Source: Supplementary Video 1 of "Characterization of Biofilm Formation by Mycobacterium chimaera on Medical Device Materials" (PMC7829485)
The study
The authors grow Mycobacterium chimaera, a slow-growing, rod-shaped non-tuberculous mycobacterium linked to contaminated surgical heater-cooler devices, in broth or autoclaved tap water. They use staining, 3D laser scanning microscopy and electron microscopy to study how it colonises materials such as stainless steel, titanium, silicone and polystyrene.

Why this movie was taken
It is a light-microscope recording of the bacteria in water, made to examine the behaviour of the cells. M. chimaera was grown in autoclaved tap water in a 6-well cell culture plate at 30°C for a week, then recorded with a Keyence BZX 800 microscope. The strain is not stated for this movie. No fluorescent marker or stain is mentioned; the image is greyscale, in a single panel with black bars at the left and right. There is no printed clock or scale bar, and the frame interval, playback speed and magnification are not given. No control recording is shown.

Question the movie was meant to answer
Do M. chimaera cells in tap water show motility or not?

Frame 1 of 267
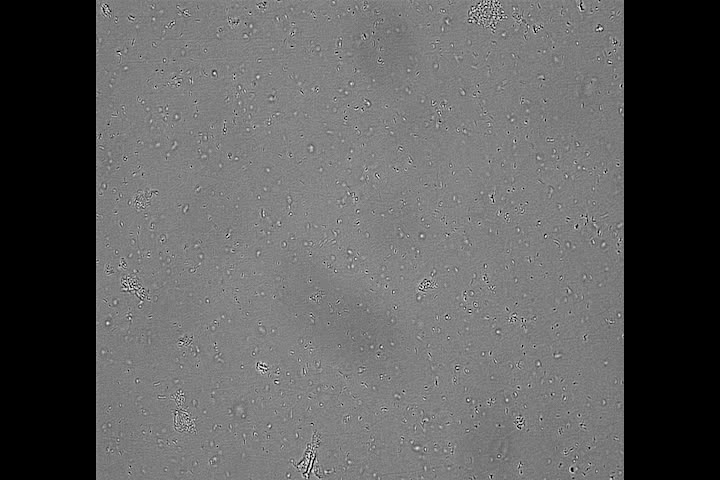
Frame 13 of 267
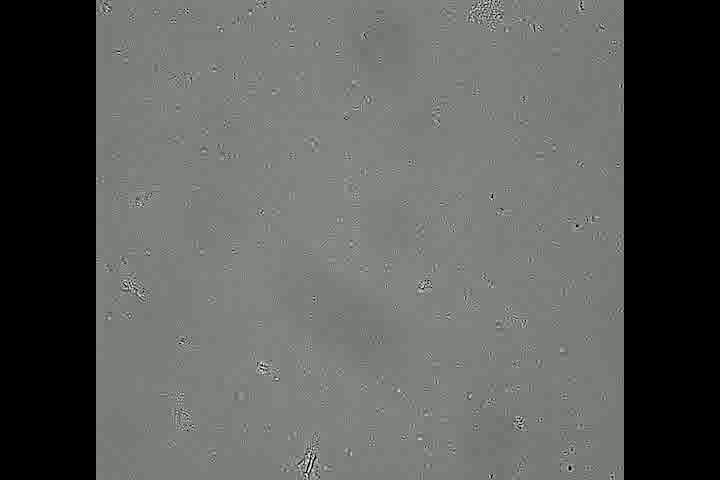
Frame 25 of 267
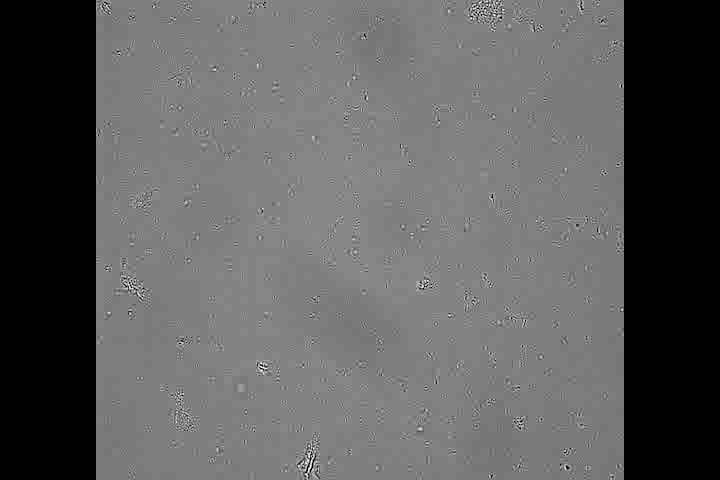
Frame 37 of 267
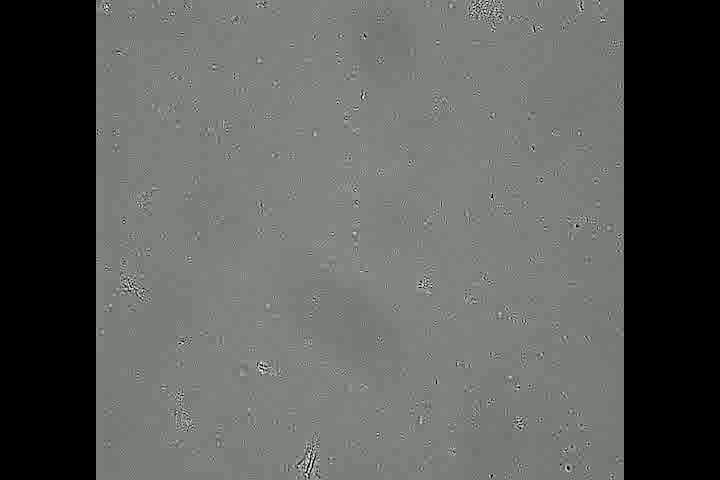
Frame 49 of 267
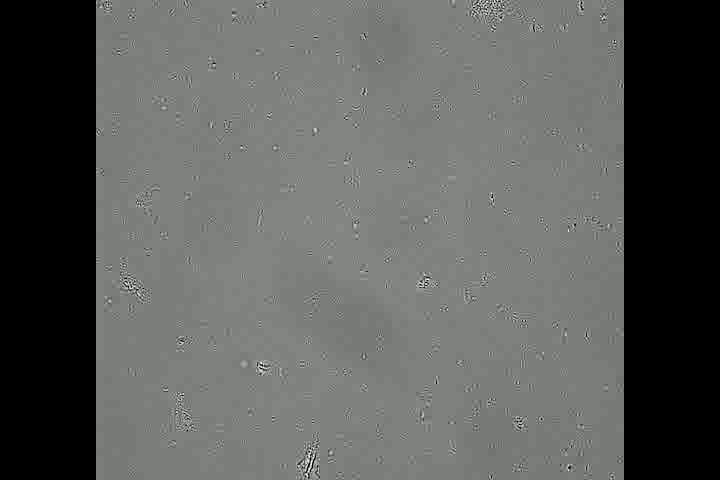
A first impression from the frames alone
The suspended disc slows by roughly a third while other drifting cells hardly slow, so it may be sinking toward the plastic. Seen in frames: positions read from the contact sheets suggest that the disc covers less distance per frame in each successive part of the movie. It ends at roughly two thirds of its opening pace, a rough reading that is a little more than the quarter in the summary. The upper-field bright speck loses much less speed, perhaps a tenth to a fifth. The elongated group keeps nearly the same pace from about frame 109, so it changes from about three quarters as fast as the disc to almost matching it. A current dying away everywhere should slow them all in proportion. Inference: the disc may be settling into slower water near the wall. It starts as a wide blurred ring and ends as a smaller, tighter spot, which fits an approach to the focal plane, although compression also alters its outline. If so, the movie catches gravity delivering a non-motile cell or small clump to a surface, which is a route to biofilm seeding without swimming.

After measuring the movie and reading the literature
Blurred drifting clump slows and sharpens; sinking unproven
In one film of mycobacteria in water, one blurred drifting particle of 14 followed loses about a third of its speed while gaining sharp detail, as a sinking particle might, but a second particle slows about as much and nothing in the film shows height, so sinking is possible and unproven.

M. chimaera is generally regarded as non-motile, yet its authors cite this movie as evidence that it moves in water. The lead asked something narrower: does one blurred particle slow because it is sinking? The film cannot settle that. Height, flow profile, density, time and scale are unknown, and one test that could be run came out against: over 14 whole-movie tracks, particles that slow are not those that sharpen (rho -0.16, p=0.58).

The slowing itself is seen. The disc travels about 215 pixels on a continuous path, and its speed falls from 0.98 to 0.73 pixels per frame. The fitted end-to-start ratio is 0.65 (0.62-0.68); keyframes alone give 0.66.

The contrast with its neighbours half holds. The bright speck falls to 0.69 (0.62-0.77), and the disc's rescaled time course describes it as well as a free curve. The elongated group keeps its pace after frame 97, at 0.94 (0.82-1.07), while the disc drops to 0.76; before that its image merges with neighbours. Of 14 tracks, 5 fall below nine tenths of their early speed and 9 do not.

So no single fading current slows everything equally. Particles may be changing height in shear, or the current may fade in part of the field. Slowing looks stronger on the left, where disc and speck lie, but not significantly (p=0.11).

Focus gives the disc some separate support. Its fine detail doubles, the largest rise of the 14, while static objects show no common trend. Re-quantising the opening disc gave at most 7.0 grey levels against the 10.3 seen late, so compression alone probably does not produce it. Against this, the most-slowed particle does not sharpen, one that barely slows sharpens 1.83-fold, the disc's core narrows only slightly, and its original ring is lost to compression after frame 12.

The best reading, inferred, is a passive cell or clump coming somewhat closer to the focal plane, possibly by sinking, at about 40%. It is not seen to land and remains the fastest of the 14.

The paper neither reports nor plots settling; it uses the video for a motility claim, and none of its six figures shows this experiment. Gravity concentrating flow-carried bacteria at lower surfaces is established in E. coli. The wider caution is that the clear long tracks move one way at mixed speeds, as in a current; that does not by itself show swimming.

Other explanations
(1) Current weakening locally, mainly in the left of the field. For: disc, speck and the 0.59 particle lie left of centre; pooled late/early is 0.79 for 5 left tracks (0.84 without the disc) and 1.05 for 9 right tracks. Against: not significant (p=0.11; p=0.26 without the disc); no trend with x (rho 0.26, p=0.37); does not explain sharpening. About 30%; may coexist with descent.
(2) Random vertical diffusion in shear, no net sinking. For: speeds change in both directions among the 14, and slowing and sharpening are uncoupled. Against: the disc's decline is smooth over 250 frames. About 18%.
(3) Uniform decay of the current. For: speck and disc share one curve. Against: 9 of 14 lose a tenth or less, or speed up. About 7%.
(4) Compression or tracking artefact. For: from frame 13 images are coarse 8x8 blocks with keyframes every 12 frames. Against: continuous kymograph path; keyframes alone give 0.66. Below 3% for the slowing, about 25% for the size of the sharpening.
(5) Swimming. The clear long tracks run one way, and the reverse-direction control search is weaker (median supported fraction 0.49 v 0.75). About 2%; a search limited to two directions cannot exclude a rare swimmer.

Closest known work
Nearest opened: PMC10383686 (passages). E. coli in channel flow sediment, concentrate at the lower surface and so attach more there. Same: gravity delivers flow-carried bacteria to a lower surface. Differs: species, controlled flow, population counts. Left as new, if real: one M. chimaera particle followed while slowing and sharpening, in tap water; sinking itself is not new.
PMC12568390 (opened at passages): M. smegmatis spreads passively with a free-flowing suspension and no active motility; on agar, no settling.
PMC12613882 (searched inside for motility and settling, no match): M. chimaera biofilm and disinfectants.
PMC4477443 (listed, not opened): sliding in M. colombiense.
PMC7829485 (source, opened): claims motility from this movie.

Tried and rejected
Space-time correlation for a whole-field drift speed: static objects and block artefacts dominated, no usable peak. Short automatic tracks: several merged with neighbours in kymographs, so their ratios were not used. First path search produced duplicate seeds; redone with a reverse-direction null. Its paths may still be misassigned in crowded areas, so single extreme ratios are not interpreted. Left/right pattern tested, not significant. Focus or encoder drift tested on static objects and coded-block counts, no common trend. Slowing-sharpening link tested over 14 tracks, none found; the 'without disc' line of that call did not actually exclude the disc and is not used. Ring diameter could not be followed after frame 12 because few coefficients survive per block.

